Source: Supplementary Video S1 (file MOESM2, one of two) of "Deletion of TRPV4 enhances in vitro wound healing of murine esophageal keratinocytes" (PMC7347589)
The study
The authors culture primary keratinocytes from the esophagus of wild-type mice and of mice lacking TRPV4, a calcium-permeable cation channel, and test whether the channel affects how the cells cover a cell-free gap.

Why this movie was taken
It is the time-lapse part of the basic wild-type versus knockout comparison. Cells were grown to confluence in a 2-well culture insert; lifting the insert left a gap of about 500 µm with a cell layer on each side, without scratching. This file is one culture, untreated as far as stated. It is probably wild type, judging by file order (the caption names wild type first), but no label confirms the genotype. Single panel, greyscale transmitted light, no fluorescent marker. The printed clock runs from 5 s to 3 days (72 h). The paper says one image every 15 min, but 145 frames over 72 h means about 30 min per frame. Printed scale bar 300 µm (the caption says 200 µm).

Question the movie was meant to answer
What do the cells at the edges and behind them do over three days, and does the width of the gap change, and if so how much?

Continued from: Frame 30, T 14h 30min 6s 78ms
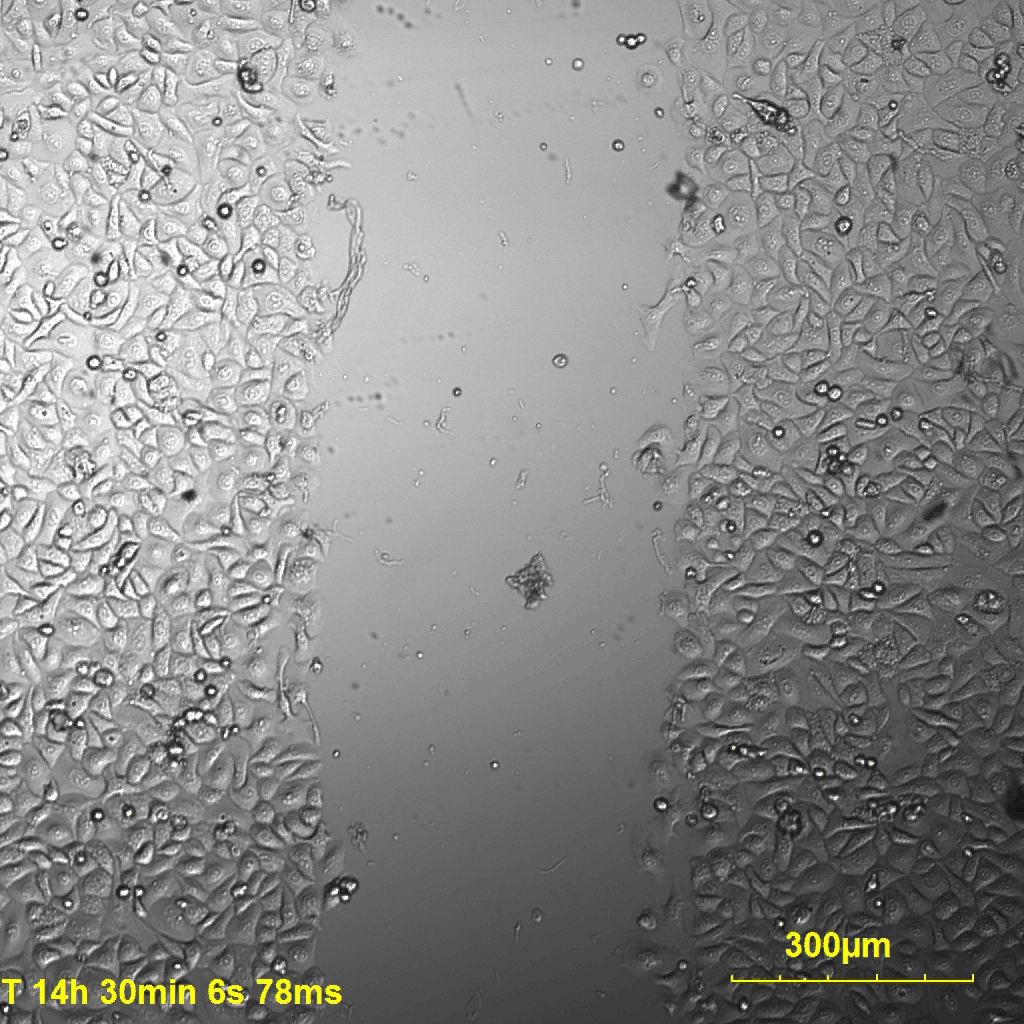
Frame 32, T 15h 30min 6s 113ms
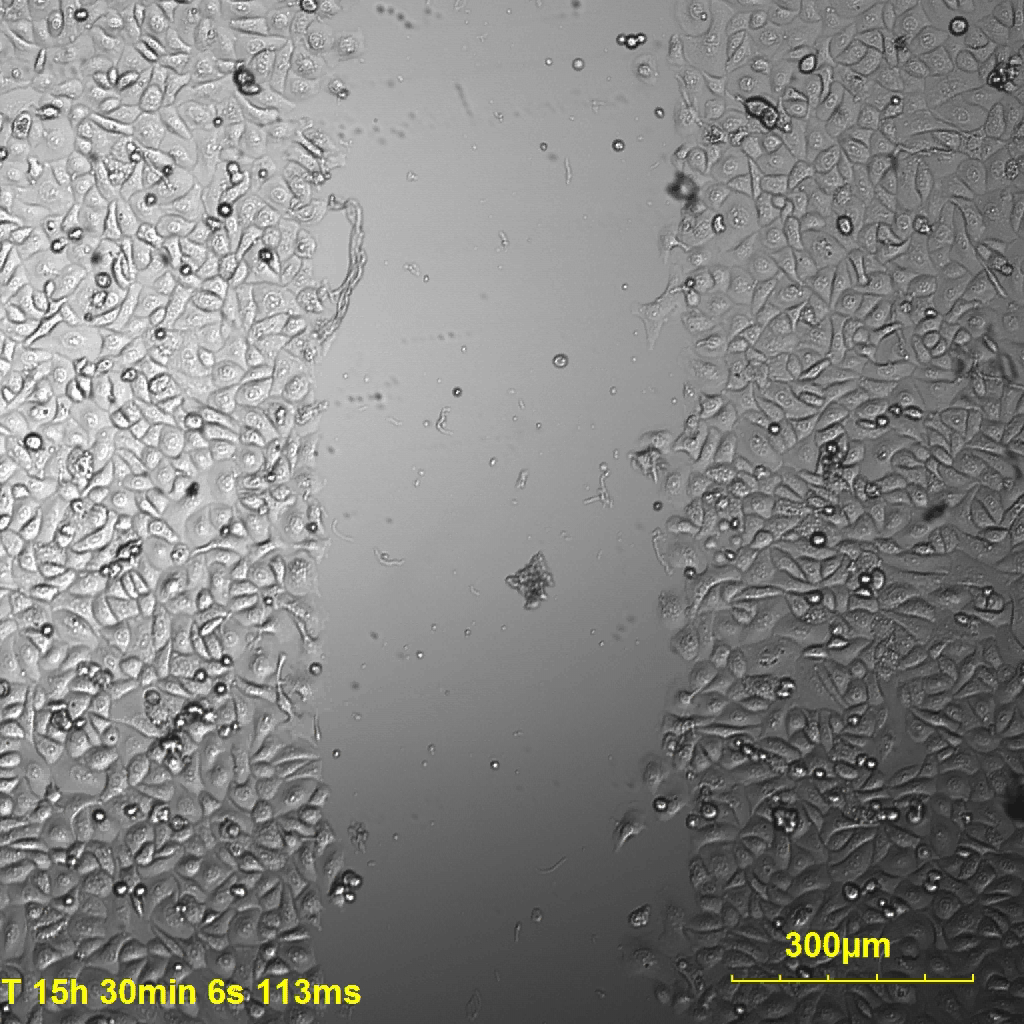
The facing sheet now advances mainly through single cells rather than as a sheet. Low on that margin, a flat cell just past the border stretched outward with a curved process trailing toward the sheet by 15 h. By 15 h 30 min it was an elongated cell some 30-35 µm farther out, apparently detached from its neighbours. That sequence fits a cell crawling by front protrusion and rear release; weakened cadherin contacts probably let it go. It brings the narrowest cell-to-cell gap to about 360 µm, but the continuous borders remain roughly 430-450 µm apart. The fan cell higher up kept its outline and gained no ground, so spreading there has not become forward movement. The opposite margin is still near its old line.

Division continues behind the edges. The doublet in the facing sheet had flattened by 15 h, which supports calling it a division. In the other sheet, a large sphere seen at 15 h was probably two angular daughters by 15 h 30 min.

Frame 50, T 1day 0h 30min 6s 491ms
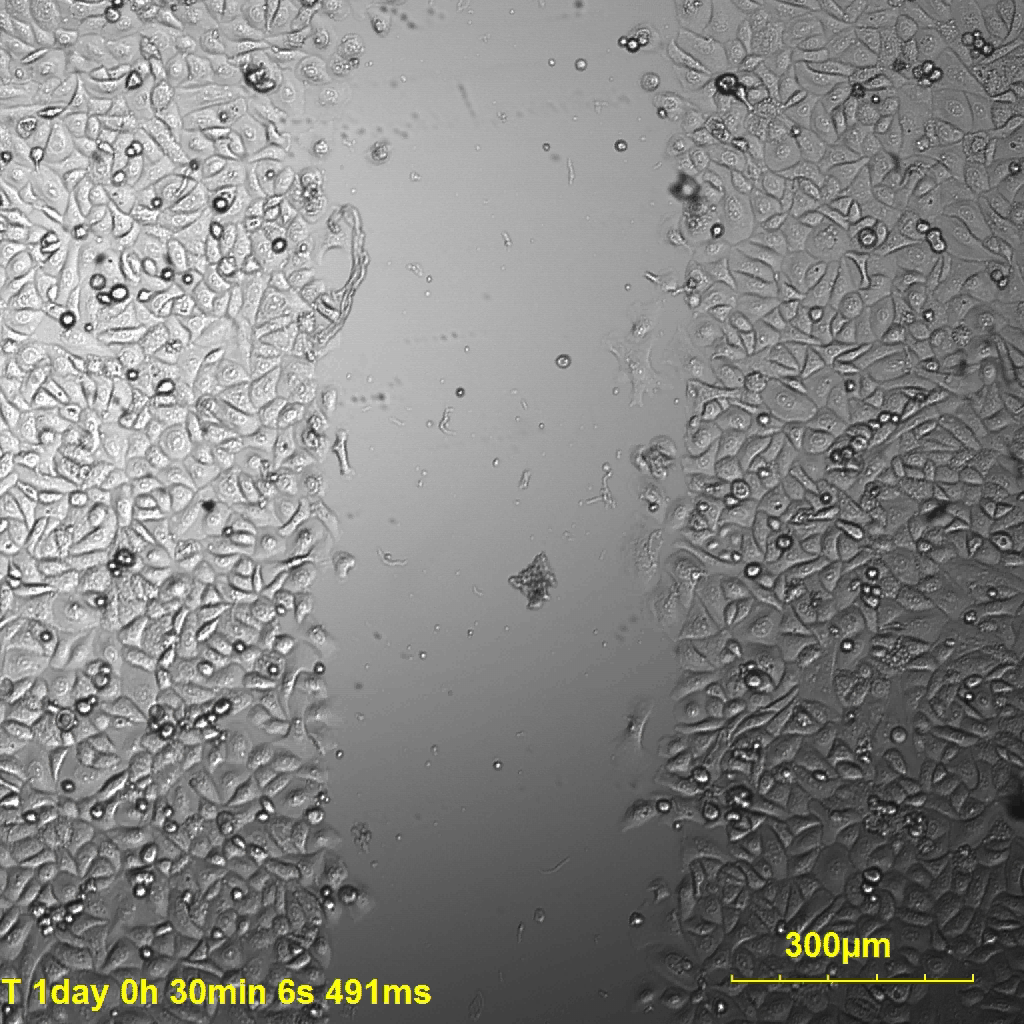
At one day, the keratinocytes still have not closed the gap: edge cells crawl out, but most do not keep going and few cells behind follow. On the notched side, a spindle-shaped cell lay just beyond the border by 18 h 30 min. What is probably the same cell then shortened, came back against the margin and was bipolar along it by 24 h 30 min. The lone elongated cell low on the facing side has also gained no ground and lies slightly nearer its sheet, so my earlier reading of advance through single cells was too strong. Protrusion works, but stable polarity or new adhesion is probably lacking.

The facing margin makes the clearest gains. The fan cell freed its stalk by about 18 h and crept along the border and outward, and a neighbour that had left the edge by 16 h 30 min moved out beside it; these very flat cells now reach roughly 90 µm past the old line, and others have spread midway down that edge. So one departing cell can be joined by another, although the sheet as a whole stays put. The continuous borders average about 430 µm apart, narrowing to about 360 µm between outlying cells. Bright doublets suggest that division continues, so proliferation still is not becoming net advance.

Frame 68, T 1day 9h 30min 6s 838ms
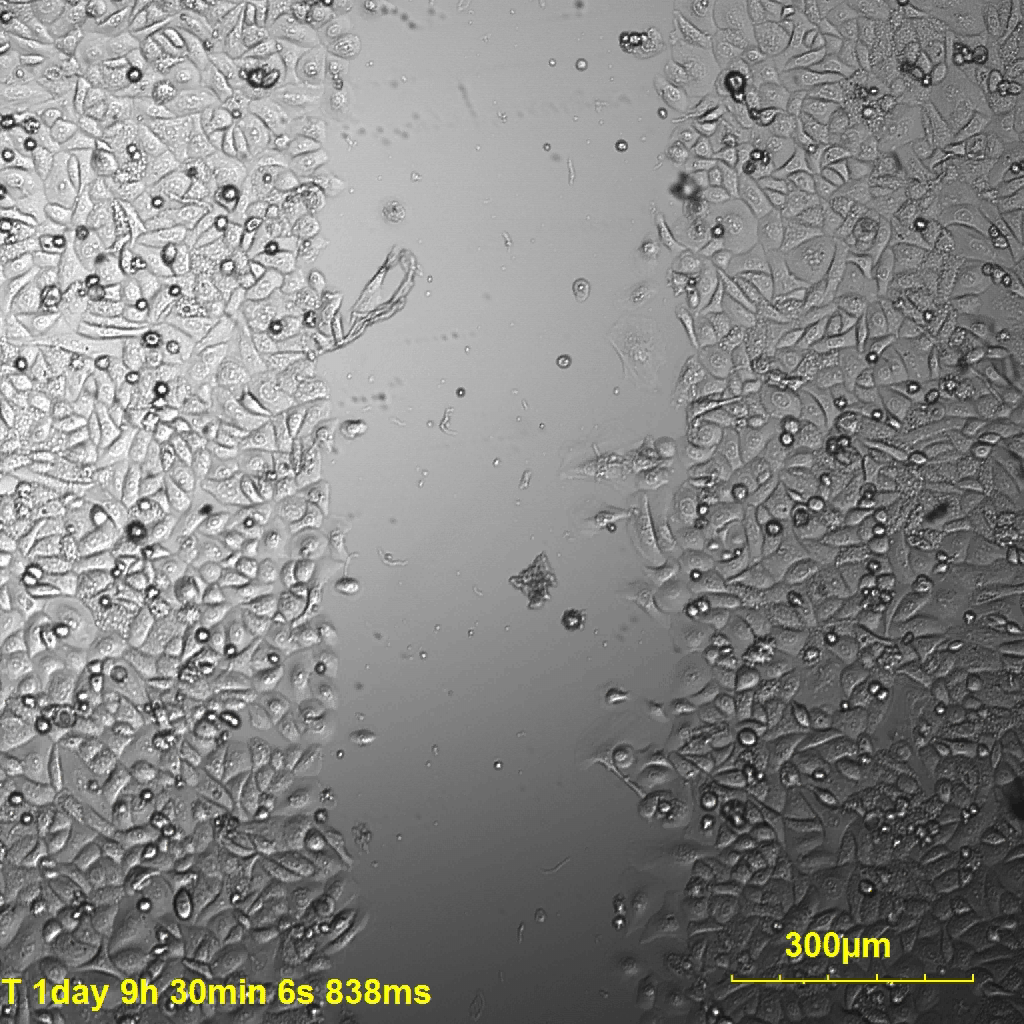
Keratinocytes on the facing side now leave the edge in small groups, but the sheet behind follows only a little. Midway down, a granular clump that had sat beyond the border has opened into spread cells with a tapered tip about 140 µm past the old line. Lower down, several cells sit beyond the border and one sends out a long process. This narrows the gap to about 290 µm between outlying cells; the continuous borders average roughly 400 µm apart.

Advance is still reversible. One facing cell stretched along the free edge by 30 h 30 min, lay separate in the gap by 32 h and still crawled behind a broad front at 33 h; half an hour later it had rounded at that spot into a dark sphere, dying or entering mitosis. The bipolar cell on the notched side also rounded up and gained little ground.

Division now reaches the free margin. A flat cell on the facing border rounded by 32 h, showed a line across its middle at 32 h 30 min and was two spreading daughters by 33 h. Behind the notched margin, a round pair at 26 h flattened by 27 h 30 min, probably also a division. Recessed cells high on that side have filled out to the old line and stop there, which fits a surface limit, such as missing matrix, better than inability to move. Crowding still does not drive the border far outward.

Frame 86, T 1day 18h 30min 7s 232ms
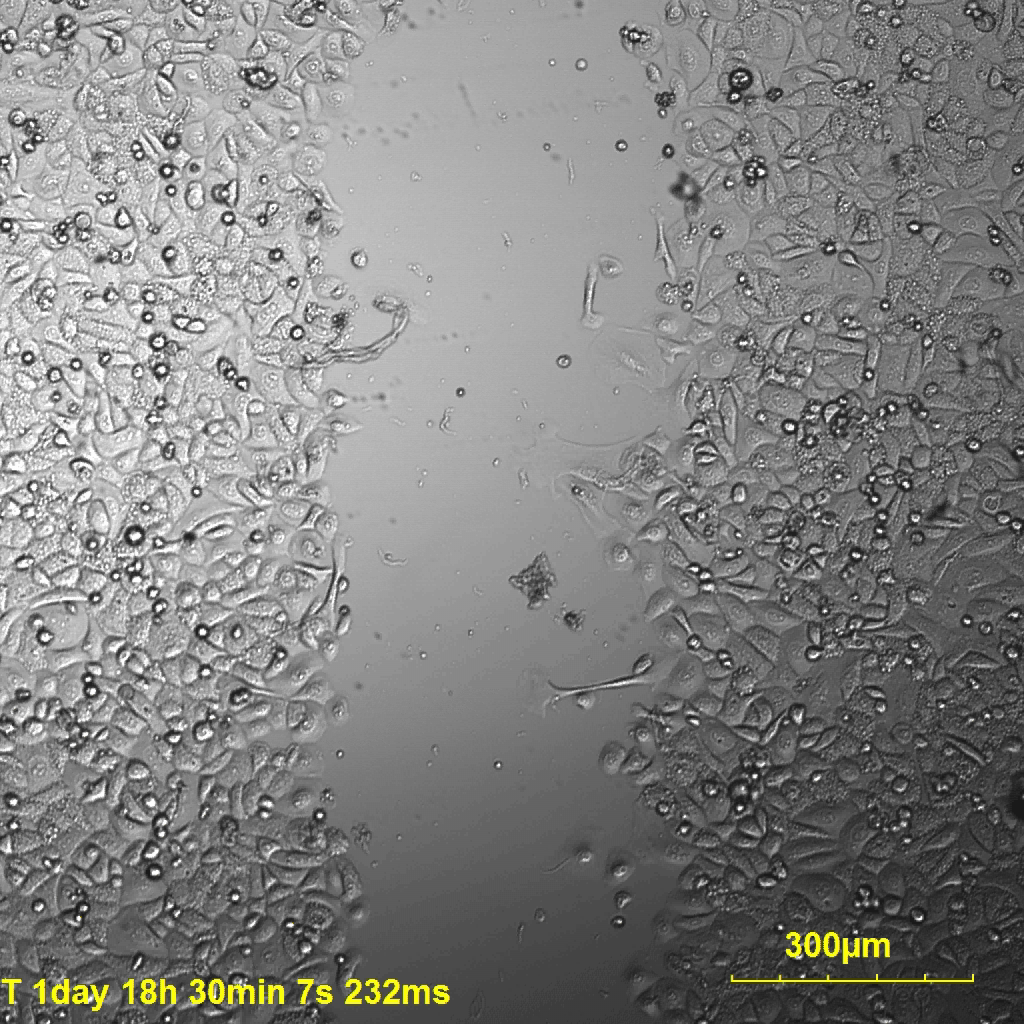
The facing sheet is starting to consolidate its gains: keratinocytes midway and lower on that edge now form a more continuous fringe, bringing the borders there to roughly 350-390 µm apart, although the upper edge advances less. So my view that the cells behind barely follow is weakening, locally. Perhaps the outlying cells lay down matrix that others can use.

Single cells still go furthest. One low on that edge stretched into a long cell with a flat, spread tip between 39 h 30 min and 42 h 30 min, narrowing the gap between cells to about 250 µm. Higher up, a rounded cell in the gap has probably spread into the slender one now there.

On the notched side, an outlying cell became a spindle by about 38 h, then rounded again without net advance, while another lies along the border. The peeled strand there swung freely until about 41 h, so it was not migrating; by 42 h, however, a flat skirt had opened at its tip, probably a cell on the strand gripping the plastic.

The dark sphere in the gap blebbed and shrivelled rather than dividing, which favours death.

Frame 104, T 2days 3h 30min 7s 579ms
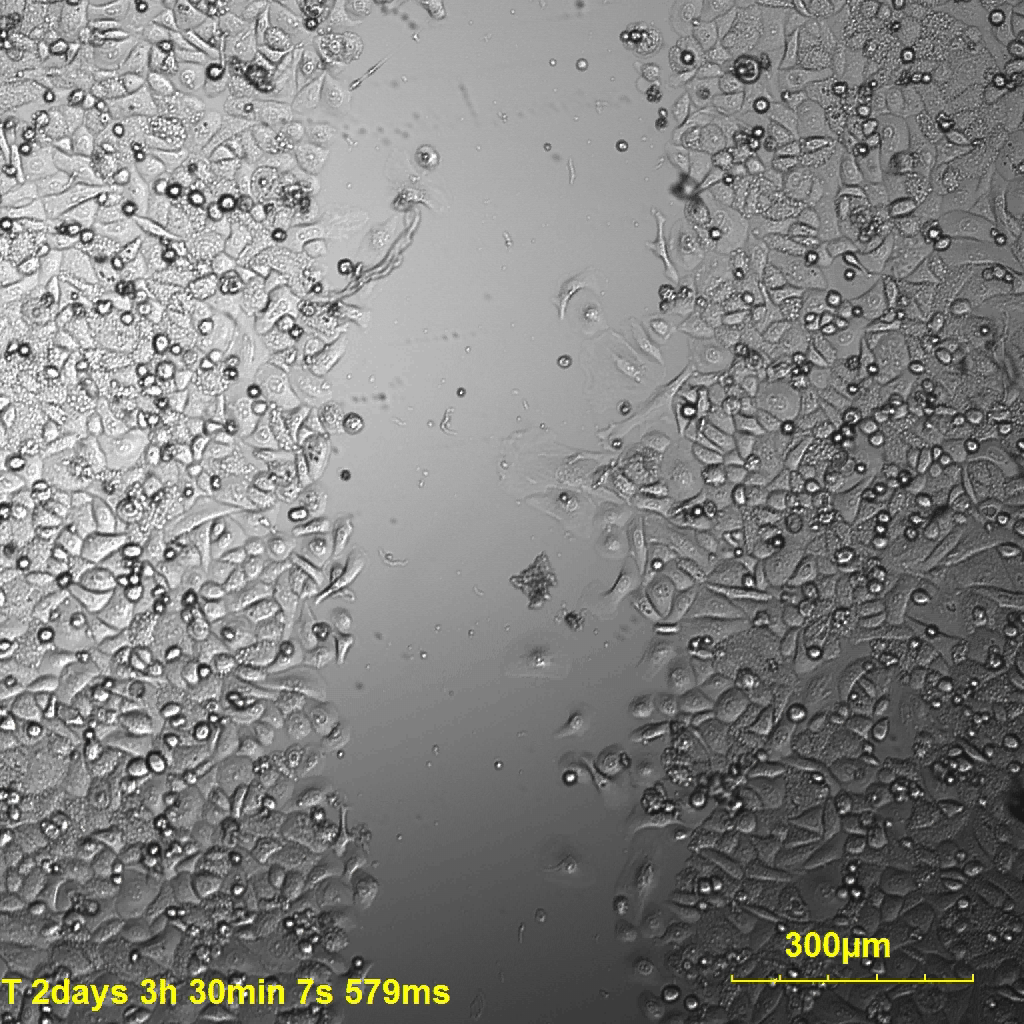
The facing sheet has moved from scattered escape to local, supported spreading. Midway down that edge, flat keratinocytes reach roughly 225 µm past the old line through a thin, broad skirt, probably a lamellipodium, and cells now fill the space behind it, with that border about 290-310 µm from the other side. Elsewhere the borders remain about 310-430 µm apart, and the narrowest spans between cells are roughly 210 µm.

Polarised crawling still does not last. The long cell low on that edge stretched further, broke free at the rear by about 46 h and had shortened into a flat cell by 48 h 30 min. The second flat cell beside it at 50 h is the small rounded cell that had already lain next to it, so this was not a division.

The notched border has barely moved, with one exception: the cell at the strand's tip spread into a broad lamella by 43 h 30 min and crawled about 110 µm by 51 h 30 min, mostly along the gap, straightening the strand behind it. A cell carrying this load must be exerting traction on the plastic, probably through integrin adhesions. Bare plastic can therefore support adhesion, making a purely missing-matrix limit less likely.

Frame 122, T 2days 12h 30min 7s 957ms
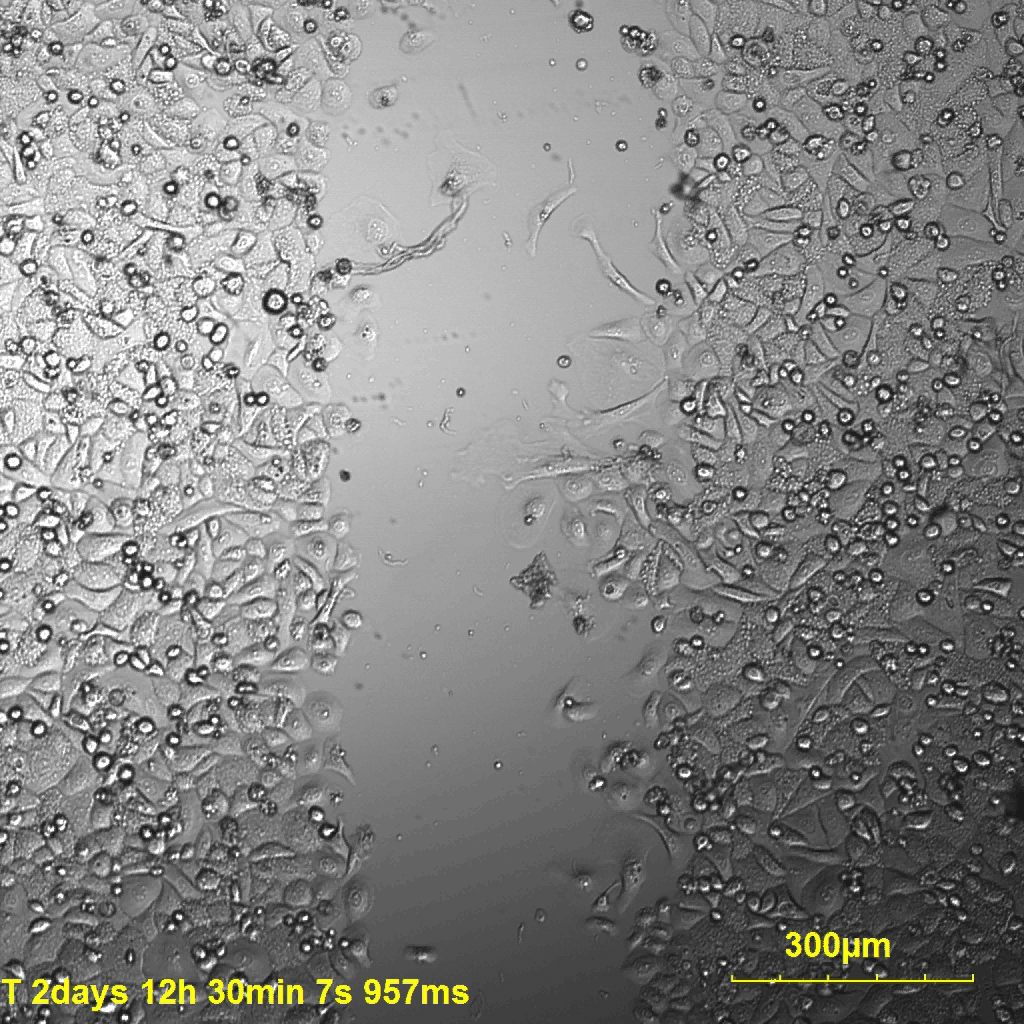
Keratinocytes on the notched side are finally leaving their margin. Beside the strand, one sent out a protrusion by 53 h, stretched into a spindle by 54 h 30 min, fanned at its front by 56 h, and by 57 h 30 min lay separate and flat, about 60 µm out. It then gained little. The strand's tip has become a broad, flat fan some 50 µm farther on, and the strand is drawn taut, which supports my reading of traction. Other flat cells lie just beyond this margin, so both sides can use bare plastic, and strong neighbour contacts now look the likelier brake.

The facing skirt has thinned and extended to about 290 µm past the old line, leaving roughly 150 µm at the narrowest crossing. Around it the borders are now about 220-300 µm apart, while high up, where two spindles now lie in the gap, they remain near 400 µm. Low down, outlying cells gained nothing, and crossings there are about 280-370 µm.

Within the notched sheet, one stellate cell took about 6 h to become a large sphere. That is far slower than the earlier mitoses, so detachment or death is likelier than division.

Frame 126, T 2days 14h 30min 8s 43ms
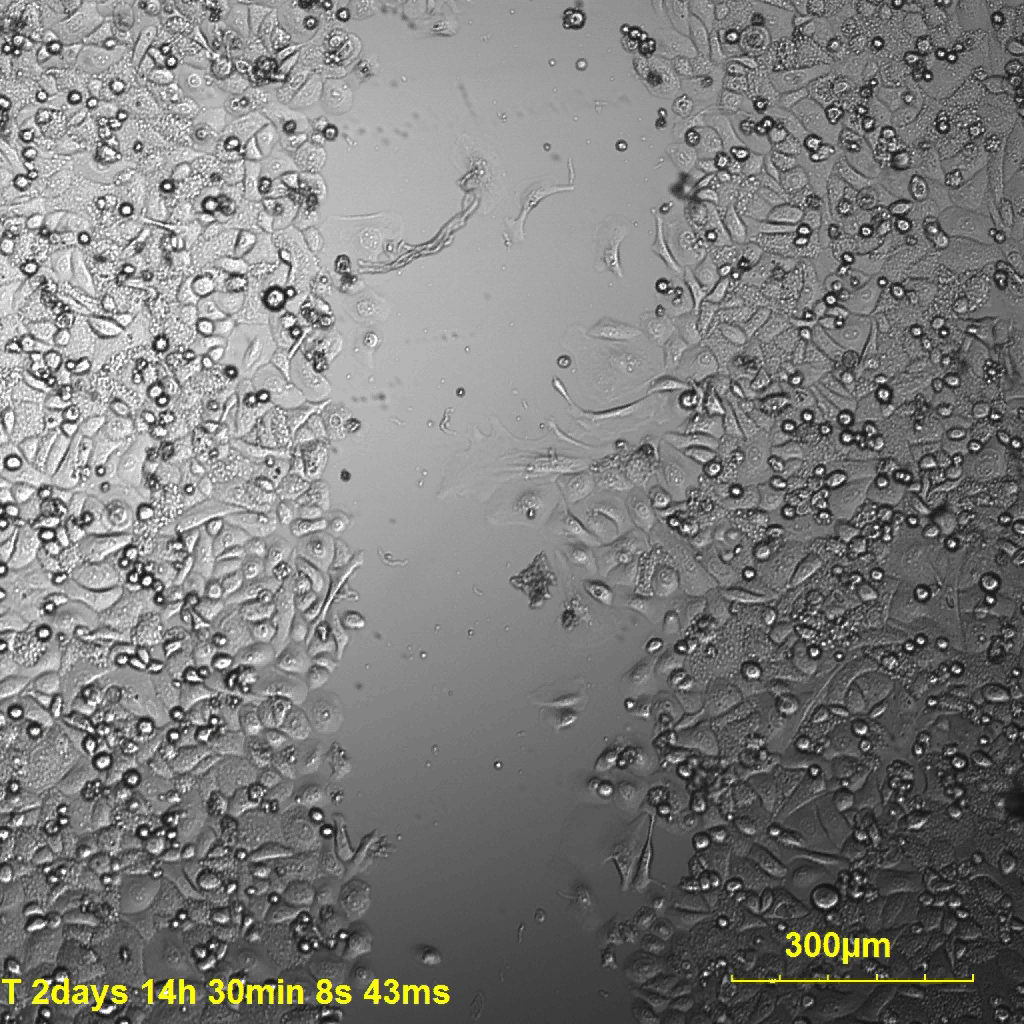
Keratinocytes are pulling hard on the plastic, but much of that force goes into stretching and recoil rather than steady advance. High on the facing side, the spindle that had been joined to the edge kept its length until 61 h 30 min; by 62 h its front had drawn back about 40 µm while its rear still lay near the edge, and by 62 h 30 min the rear had come free, leaving a compact, separate cell. Its front hold probably failed first, with actomyosin contraction then drawing the body together. The spindle nearer mid-gap shifted roughly 25 µm outward while its tail stayed put. The strand's base has also come away from the margin, further supporting traction by its tip.

The facing skirt gained about 20 µm, narrowing the closest crossing to roughly 125 µm; most borders have barely moved. On the notched side, a forked process emerged low down, but two outlying cells below the strand elongated in turn and were round again by 62 h 30 min, so polarity still does not persist.

The large sphere remains single, again favouring detachment or death over division.

